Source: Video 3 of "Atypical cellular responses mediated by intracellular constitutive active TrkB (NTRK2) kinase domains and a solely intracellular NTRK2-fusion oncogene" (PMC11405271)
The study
The authors overexpress TrkB, TrkB mutants, isolated TrkB kinase domains and a fusion oncogene in cultured cell lines, without adding the natural ligand, and test what they do to cell shape, the actin cytoskeleton, signalling, migration and gene expression.

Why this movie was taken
It is part of a live-imaging comparison of cells expressing normal TrkB or a mutant. Here, HEK293 cells were co-transfected with GFP-actin and TrkB-YFF, in which two neighbouring tyrosines of the kinase activation loop (Y705 and Y706) are replaced by phenylalanine. This is the overview field; other movies show normal TrkB or closer detail. Single panel, greyscale: the signal is GFP-actin, seen by confocal microscopy; TrkB-YFF itself is not visible. Imaged from about 24 h after transfection. The printed clock runs from 0 to 257.69 s over 74 frames, about 3.5 s apart. Scale bar 25 µm.

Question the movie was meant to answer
What shape do cells expressing this TrkB mutant have, and how do their actin and cell edges behave over a few minutes?

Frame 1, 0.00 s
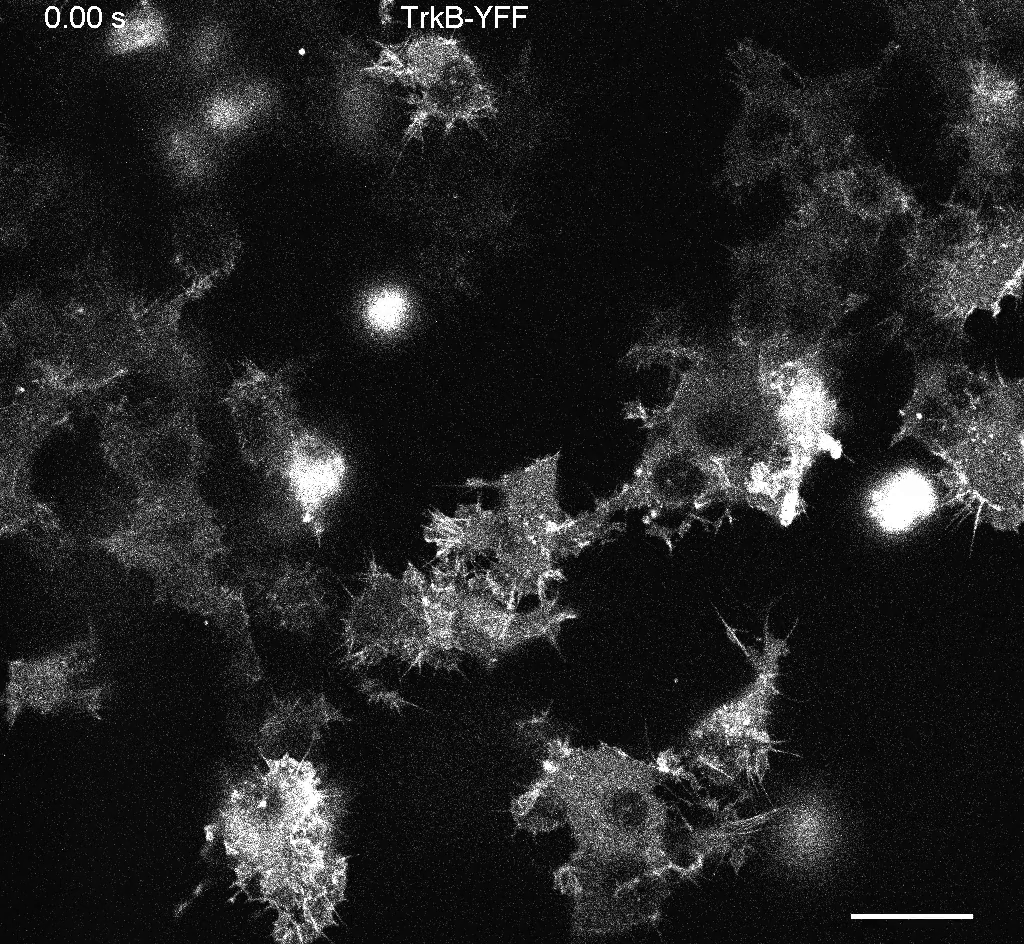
These HEK293 cells make TrkB-YFF together with GFP-actin, which reports both free actin monomer and actin built into filaments. Normally, BDNF brings the kinase domains of paired TrkB receptors into action; they phosphorylate each other's activation-loop tyrosines, and the active receptor signals through adaptors to Ras/ERK, PI3K and PLCγ, and to the Rho-family GTPases that steer actin assembly. In other cell-line work most TrkB is already an inactive dimer before BDNF binds, with only very low basal phosphorylation [PMC3284413], so strong overexpression might activate it without ligand. Replacing Y705 and Y706 should impair that step, so the movie probes what shape and edge behaviour cells have when the loop lacks these two tyrosines.

At the start, most cells in the focal plane are spread and adherent, many of them in contact with neighbours. GFP-actin fills their flat cytoplasm diffusely, is weaker over the nuclei, and concentrates at the margins in fine spikes that look like filopodia or retraction fibres, and in thicker folds that are probably ruffles. In the close-up, one cell extends a tapered process ending in several long spikes, beside a broad, flat cell with a smoother margin. A few very bright, round cells are out of focus, probably lying above the layer, either loosely attached, dividing or dying. Expression varies, and GFP-actin does not prove that a given cell carries the mutant. Whether these edges are moving cannot be judged yet.

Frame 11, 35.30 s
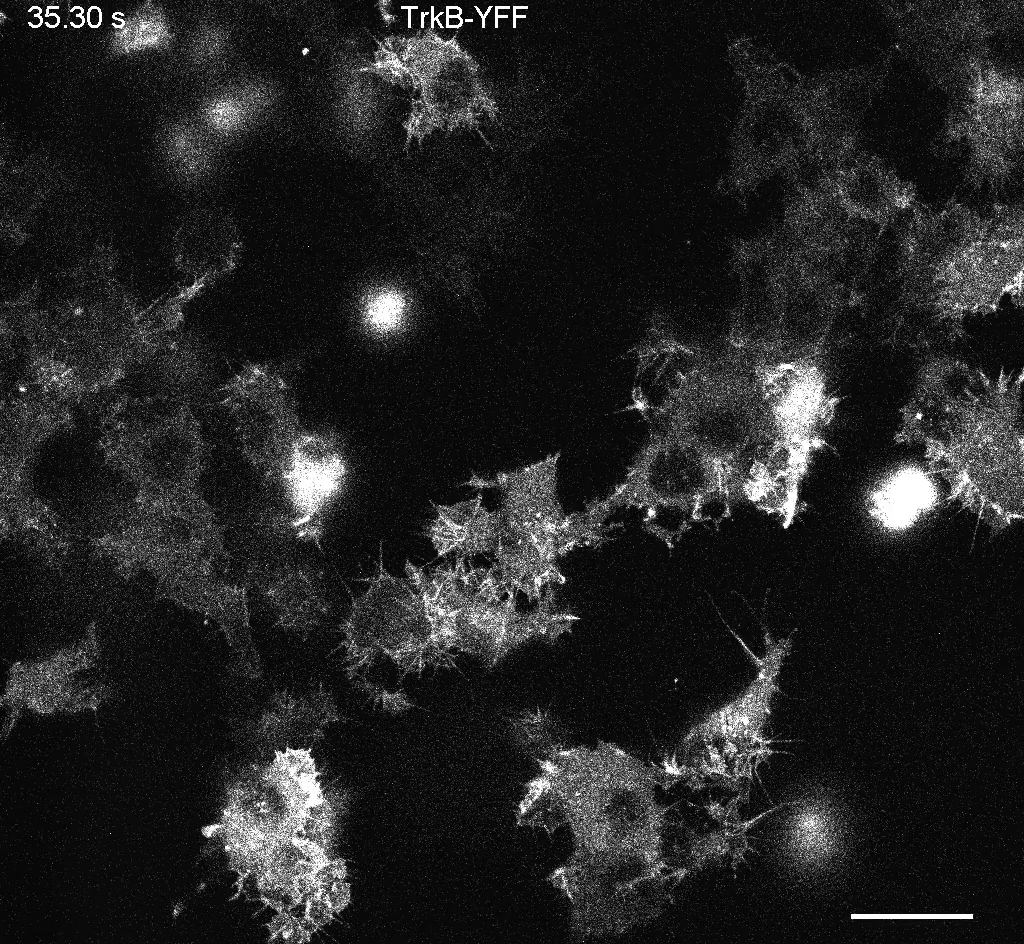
The cells keep their spread shapes and contacts while actin at their margins is rebuilt within tens of seconds, so the edges are active even though the cell bodies barely move. On the tapered cell, the longest spike beside the process tip advances steadily by about 2.5 µm, roughly 0.07 µm/s, while a thick, brighter stretch of its shaft slides about 3.5 µm back toward the base. Advance at the tip favours a growing filopodium over a passive retraction fibre, probably driven by formins or Ena/VASP adding actin there, and the sliding stretch suggests that shaft actin is drawn rearward at the same time. Filopodia of HeLa cells grow at about the same speed [PMC6689027].

Other protrusions are lost: the isolated cell's long trailing spike disappears, and the fibre bundle beside the broad, flat cell thins to about one visible spike. The brightest cell in the cluster loses its marginal knob, while the central group folds its edges differently and puts out new spikes. Retrograde flow and filament disassembly could explain the losses, though spikes may also tilt out of the optical section.

Spreading and edge turnover therefore coexist with the YFF substitution, but this field alone cannot show whether the mutant drives, dampens or leaves them unaffected.

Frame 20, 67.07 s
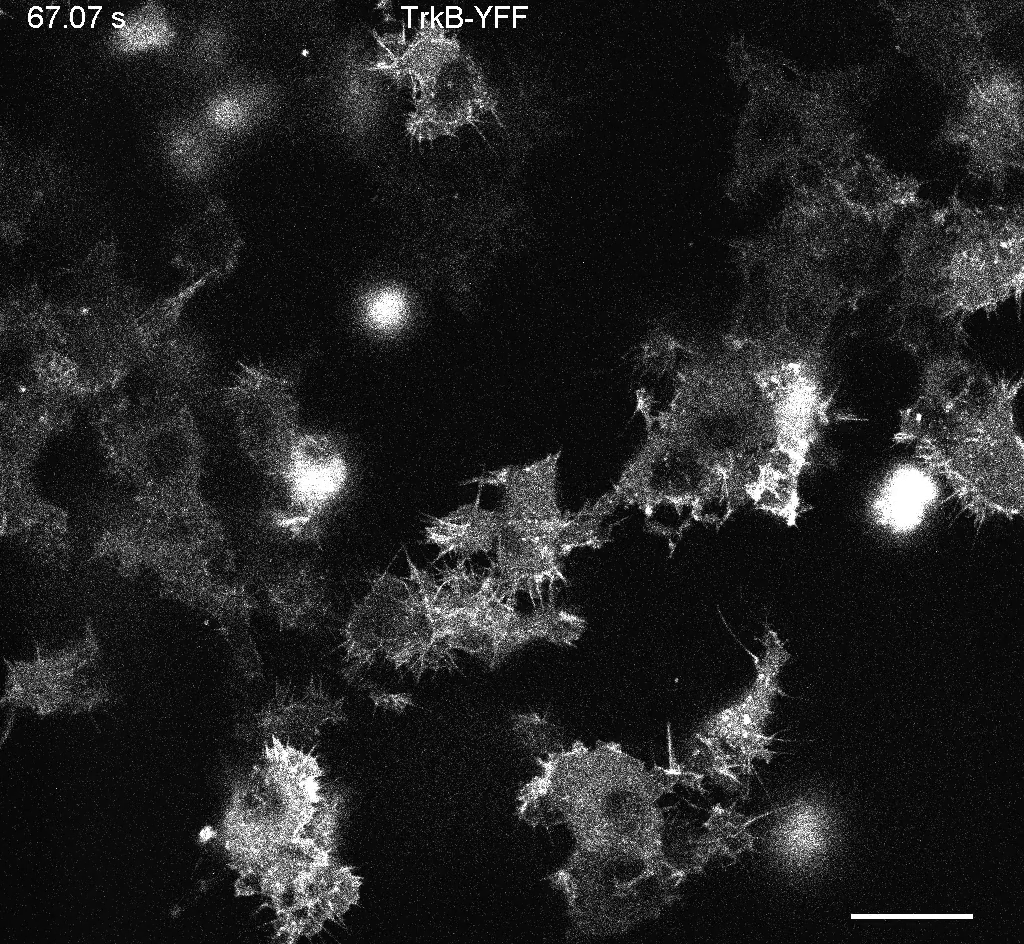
The cells keep turning over their actin protrusions while their bodies stay put, and single filopodia now switch state. The longest spike beside the tapered cell's process tip goes on growing to about 40 s, then reverses and shortens by nearly 4 µm by 67 s, while its neighbours fade and the tip narrows. Its base stays fixed and the loss is gradual, about 0.13 µm/s, so tip assembly has probably fallen below retrograde flow or disassembly.

Where the tapered and broad cells meet, a bright, stiff-looking spike comes into view: at 49-53 s only faint traces lean over the broad cell, by 56 s it is bright and about 8 µm long, and by 67 s it stands upright and is about 10 µm long. A steadily changing angle from one base, with most of the length appearing in a single 3.5 s step, would need more than 1 µm/s if it were growth, faster than filopodia usually polymerise. A preformed bundle probably pivoted into the optical section, perhaps lengthening afterwards.

The central group shows longer spikes along an inner edge, and the bright, ruffled cell pushes a lobe outward by about 2 µm, suggesting Arp2/3-type branched assembly there. Cells in this TrkB-YFF field thus retain both spiky and ruffling edges.

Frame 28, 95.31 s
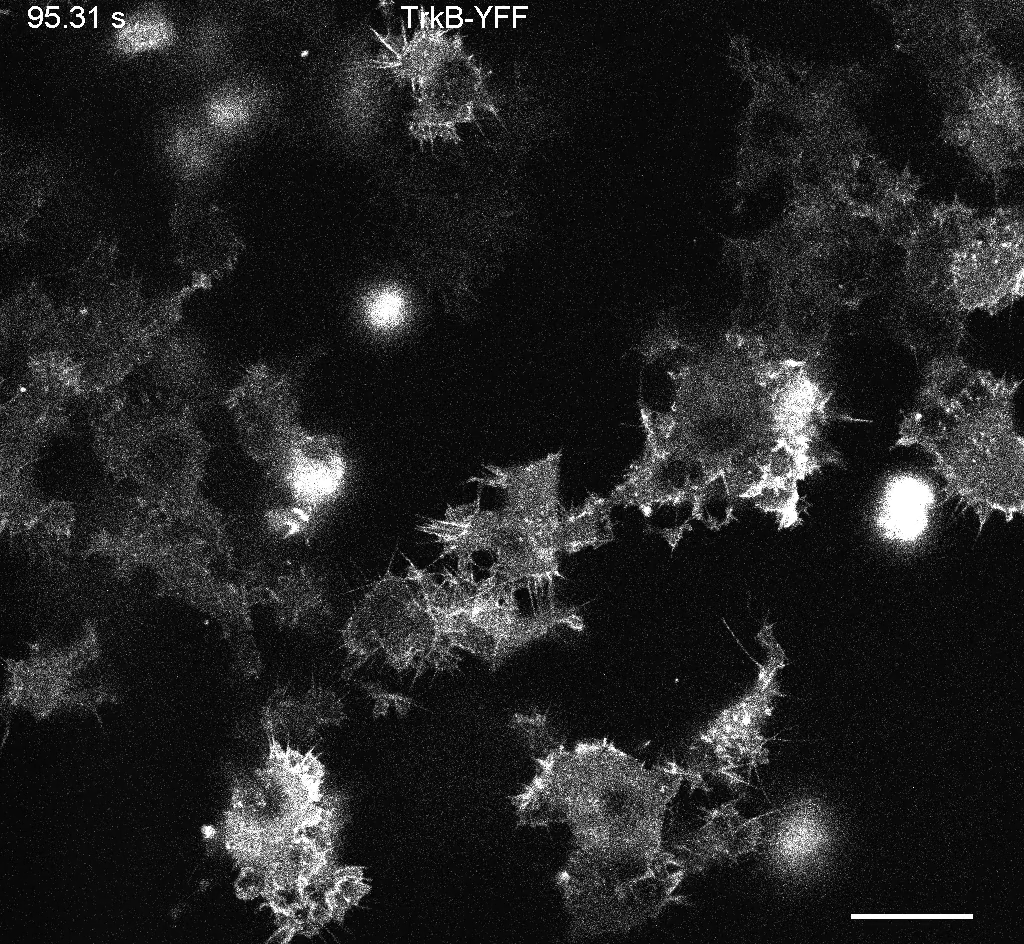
The cells keep remodelling their edges while holding their ground, and one spike now shows its mechanism. The stiff bundle between the tapered and broad cells leans progressively toward the broad cell from 67 to 81 s, its base fixed, then disappears within one 3.5 s step. Losing most of 8-10 µm that fast is too quick for ordinary filopodial retraction, so it probably swung out of the optical section, supporting the earlier pivot explanation. The tapered cell's longest filopodium instead shortens slowly, by about 2 µm in 28 s, continuing its net loss.

In the central group, gaps between neighbouring cells become clearer and are crossed by parallel actin spikes. Withdrawal of thin lamella could leave these as retraction fibres or contact-anchored bridges, though focus shifts might contribute. The bright, ruffled cell meanwhile pushes its lobed margin outward by roughly another 2 µm. Local advance and withdrawal thus coexist in this TrkB-YFF field, without visible cell-body migration.

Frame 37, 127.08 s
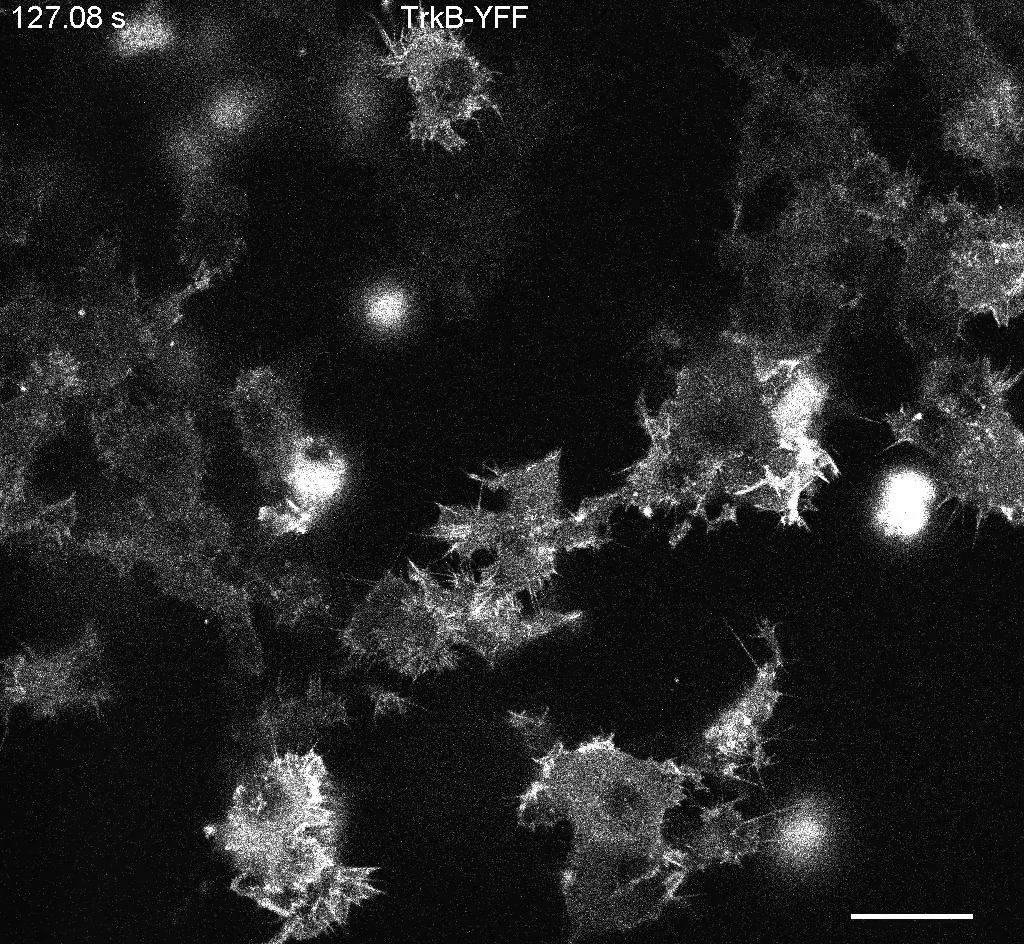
The cells now replace one kind of protrusion with another along the same margins, while their bodies stay in place. The brightest cell of the cluster brings out a new actin-rich fold on its flank facing the round, bright cell: a soft, defocused haze lies there from about 95 s, sharpens by 109 s, and by 113 s is a crisp fold reaching 4-5 µm beyond the in-focus edge, where it largely holds. Haze turning into a sharp fold at the same spot points to a ruffle that already stood above the section and came down into it, rather than one polymerised in a few seconds. Meanwhile this cell's spike toward the neighbouring cell loses its bright base, dims and is almost gone by 127 s, as that neighbour's small marginal lobe sharpens into spikes. Contact between them is not demonstrated.

The ruffled cell's curled lobes give way to straighter, rib-like bundles projecting slightly farther outward, perhaps as branched networks are rearranged into bundles. In the central group, the parallel spikes crossing a gap shorten or vanish, so those bridges were temporary. The tapered cell's longest filopodium stops its clear net loss at about 12 µm, but the cell itself is drawing in: its GFP-actin footprint, steady until about 50 s, is now roughly a fifth smaller, as the process narrows. In this TrkB-YFF field, ruffling and spike turnover therefore remain vigorous but mostly local.

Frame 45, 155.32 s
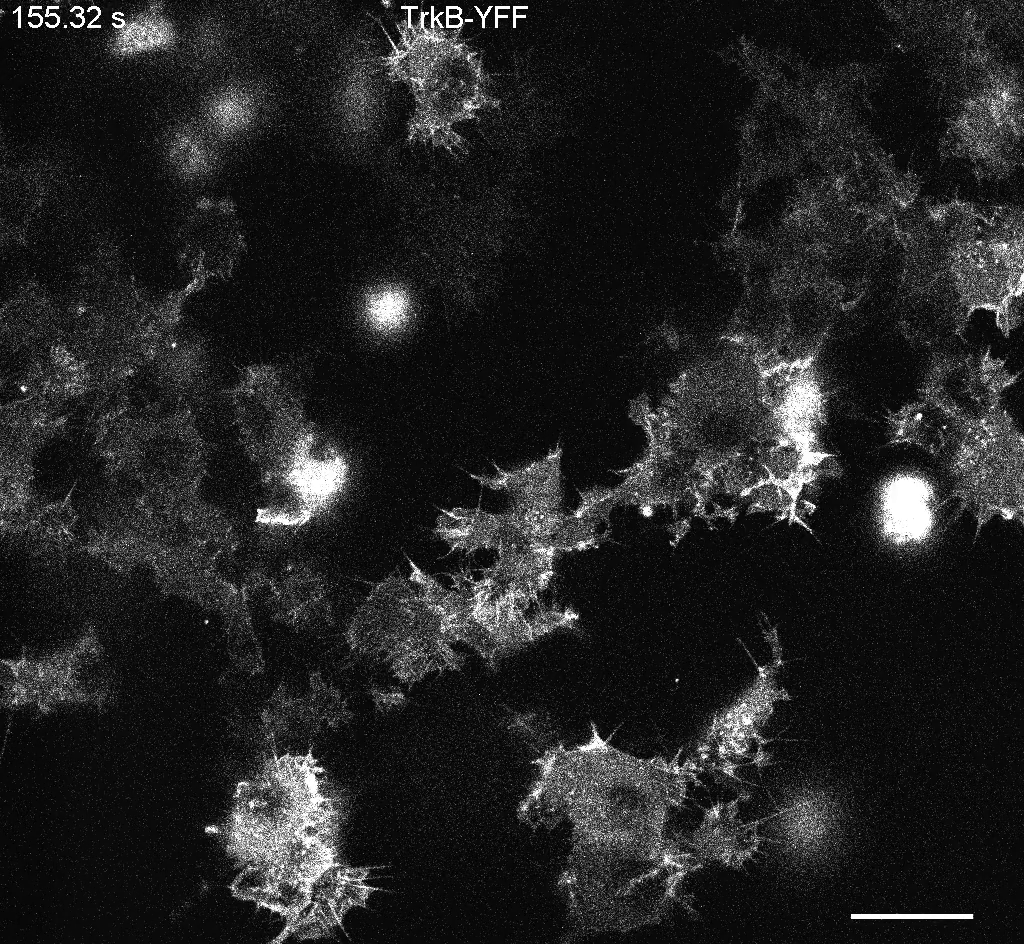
The cells shift much of their marginal actin from folds into pointed bundles, again without moving their bodies. The broad cell, whose smoother edge carried a low, serrated actin ridge, gathers it into one peak by about 141-145 s, which then carries short radiating spikes reaching a few micrometres. This gradual change suggests local filament bundling, probably by fascin-like crosslinkers, with new tip assembly; zippering of a small ruffle would look similar.

The brightest cell of the cluster loses much of its thick outer fold and keeps a thinner, star-shaped array with a long spike pointing into the open space. The ruffled cell's ribs likewise end in finer spikes, with little net advance. Conversion is not universal: the bright cell farther left gathers its irregular lower knob into a sharp, straight fold.

The tapered cell's longest filopodium holds near 12 µm until about 148 s while its outer part grows faint, then ends at about 8 µm at 155 s. Losing the outer 3-4 µm within one or two 3.5 s steps is too fast for steady shortening; a tip already thinned of actin probably dropped from view or out of the section, leaving the denser shaft. TrkB-YFF therefore does not abolish switching between protrusion states, assuming these cells express it.

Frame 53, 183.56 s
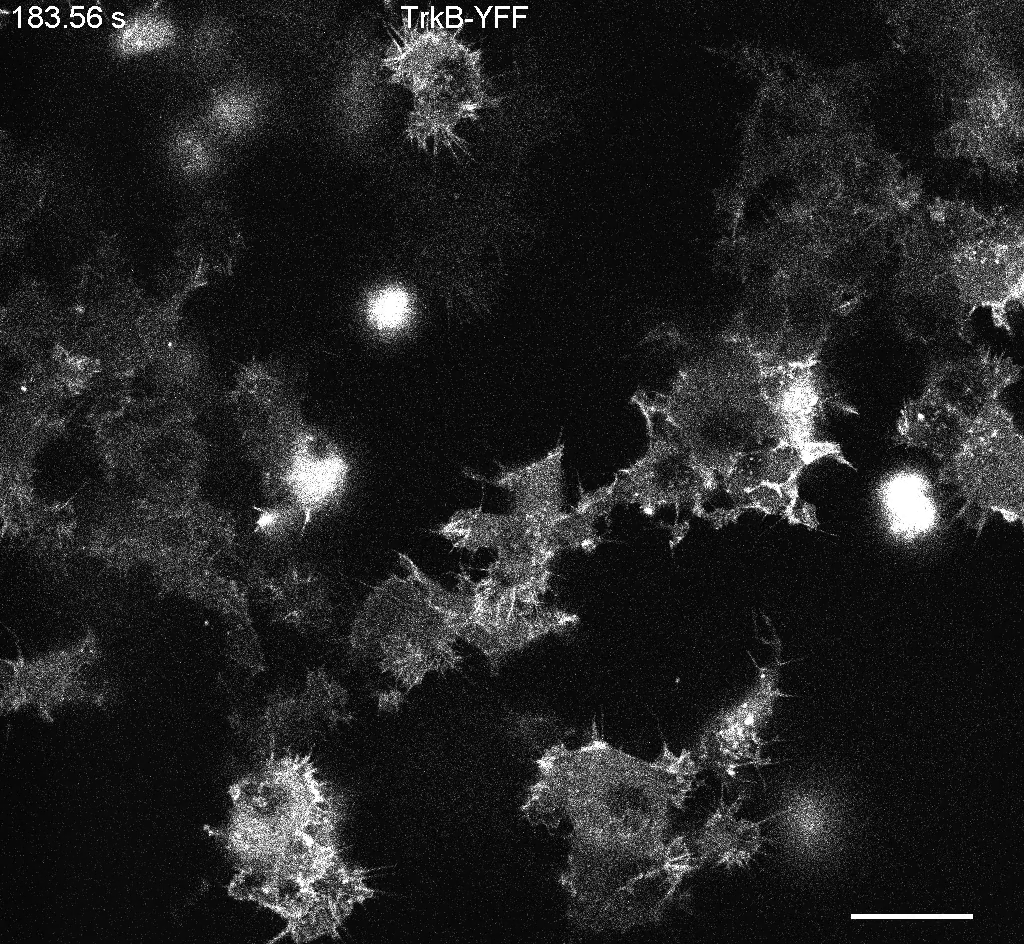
The cells do not settle into the pointed state: bundles gathered earlier are being taken apart while new folds form elsewhere on the same margins. On the brightest cell of the cluster, the flank facing the round, bright cell thickens into a straight bar with a tapered lobe beside it. The lobe is sharp at about 159 s, blurs to a haze by 166-169 s, and is sharp again from 173 s at nearly the same reach, about 4 µm beyond the bar. It was therefore not built at 173 s: a preassembled fold probably swung out of the section and back. Lower on this cell, the long spike fades and the star-shaped actin array is reshaped into curved ridges.

The broad cell's actin peak loses nearly half of its bright base, and its spikes thin to two fine ones that swing upright, so the bundle is being run down rather than kept. The bright cell farther left loses most of its straight fold over about 28 s, keeping a small spiky remnant, probably through disassembly or tilting out of focus.

The tapered cell retracts most clearly. Its longest filopodium shortens steadily from about 8 to under 5 µm, roughly 0.1 µm/s, and the flattened end of its process loses its actin filling, leaving a thin outline. Other cell bodies remain in place, so actin is probably recycled locally without producing net migration on this timescale.

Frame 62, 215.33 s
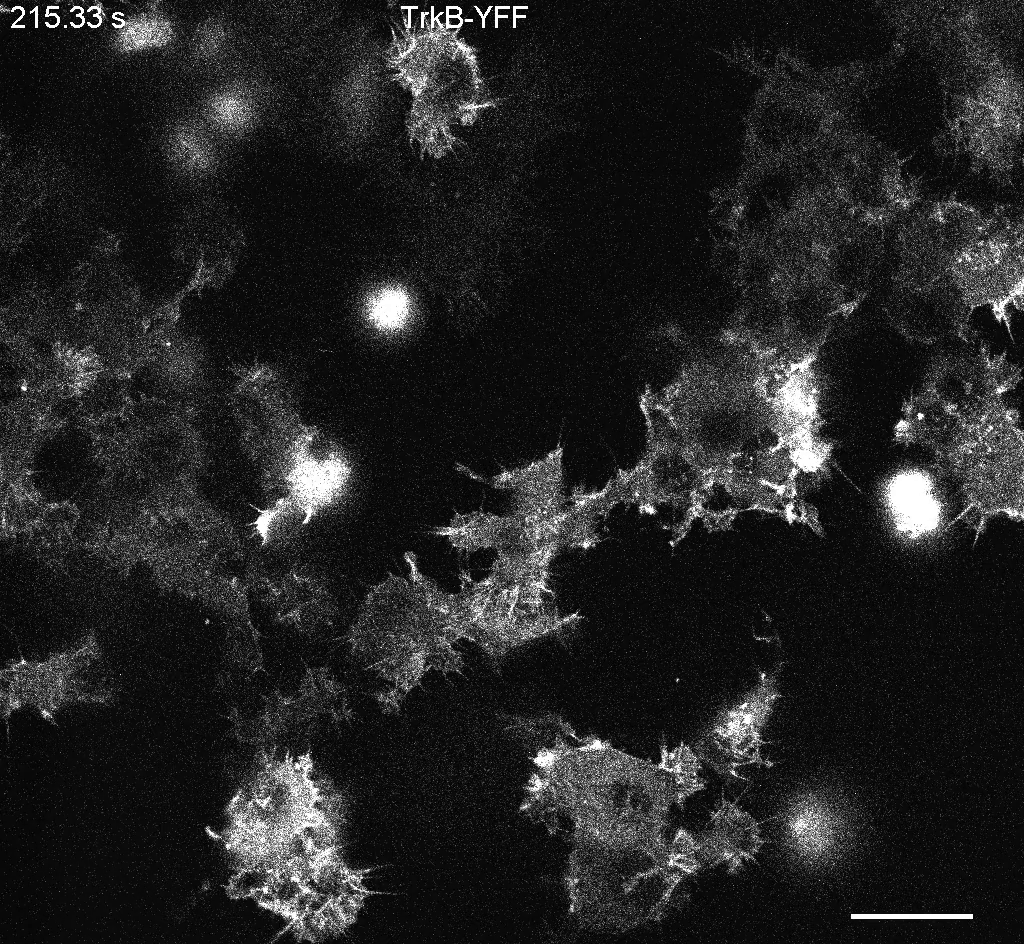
The cells reverse a recent advance: on the brightest cell of the cluster, the flap facing the round, bright cell first broadens into a fringed sheet by about 190-198 s. By 205 s it has folded back 4-5 µm into a compact, bright knob. One thin, straight spike, visible for about 8 µm, still points outward through 215 s. The flap's actin probably curled back rather than depolymerised, because the knob brightens as the sheet withdraws. The spike could be a retraction fibre left behind or a filopodium uncovered by the collapse.

The flattened end of the tapered cell's process is now only a thin, broken outline with a brighter crossbar, in the same place as the former pad, beyond the bright end of the cell. Actin has left the interior while the rim stays, as expected if thin membrane remains attached after the cell draws its contents back. The broad cell loses its upright spikes by 191 s, raises a small fan-like ruffle from the same bright base at about 198-205 s, and flattens it again by 215 s. The bright cell farther left rebuilds its lower remnant into a thicker, spiked arm joined to the body, and the isolated cell gathers a curved actin ridge along one flank.

TrkB-YFF cells, if these express it, thus keep alternating extension and withdrawal without visible migration.

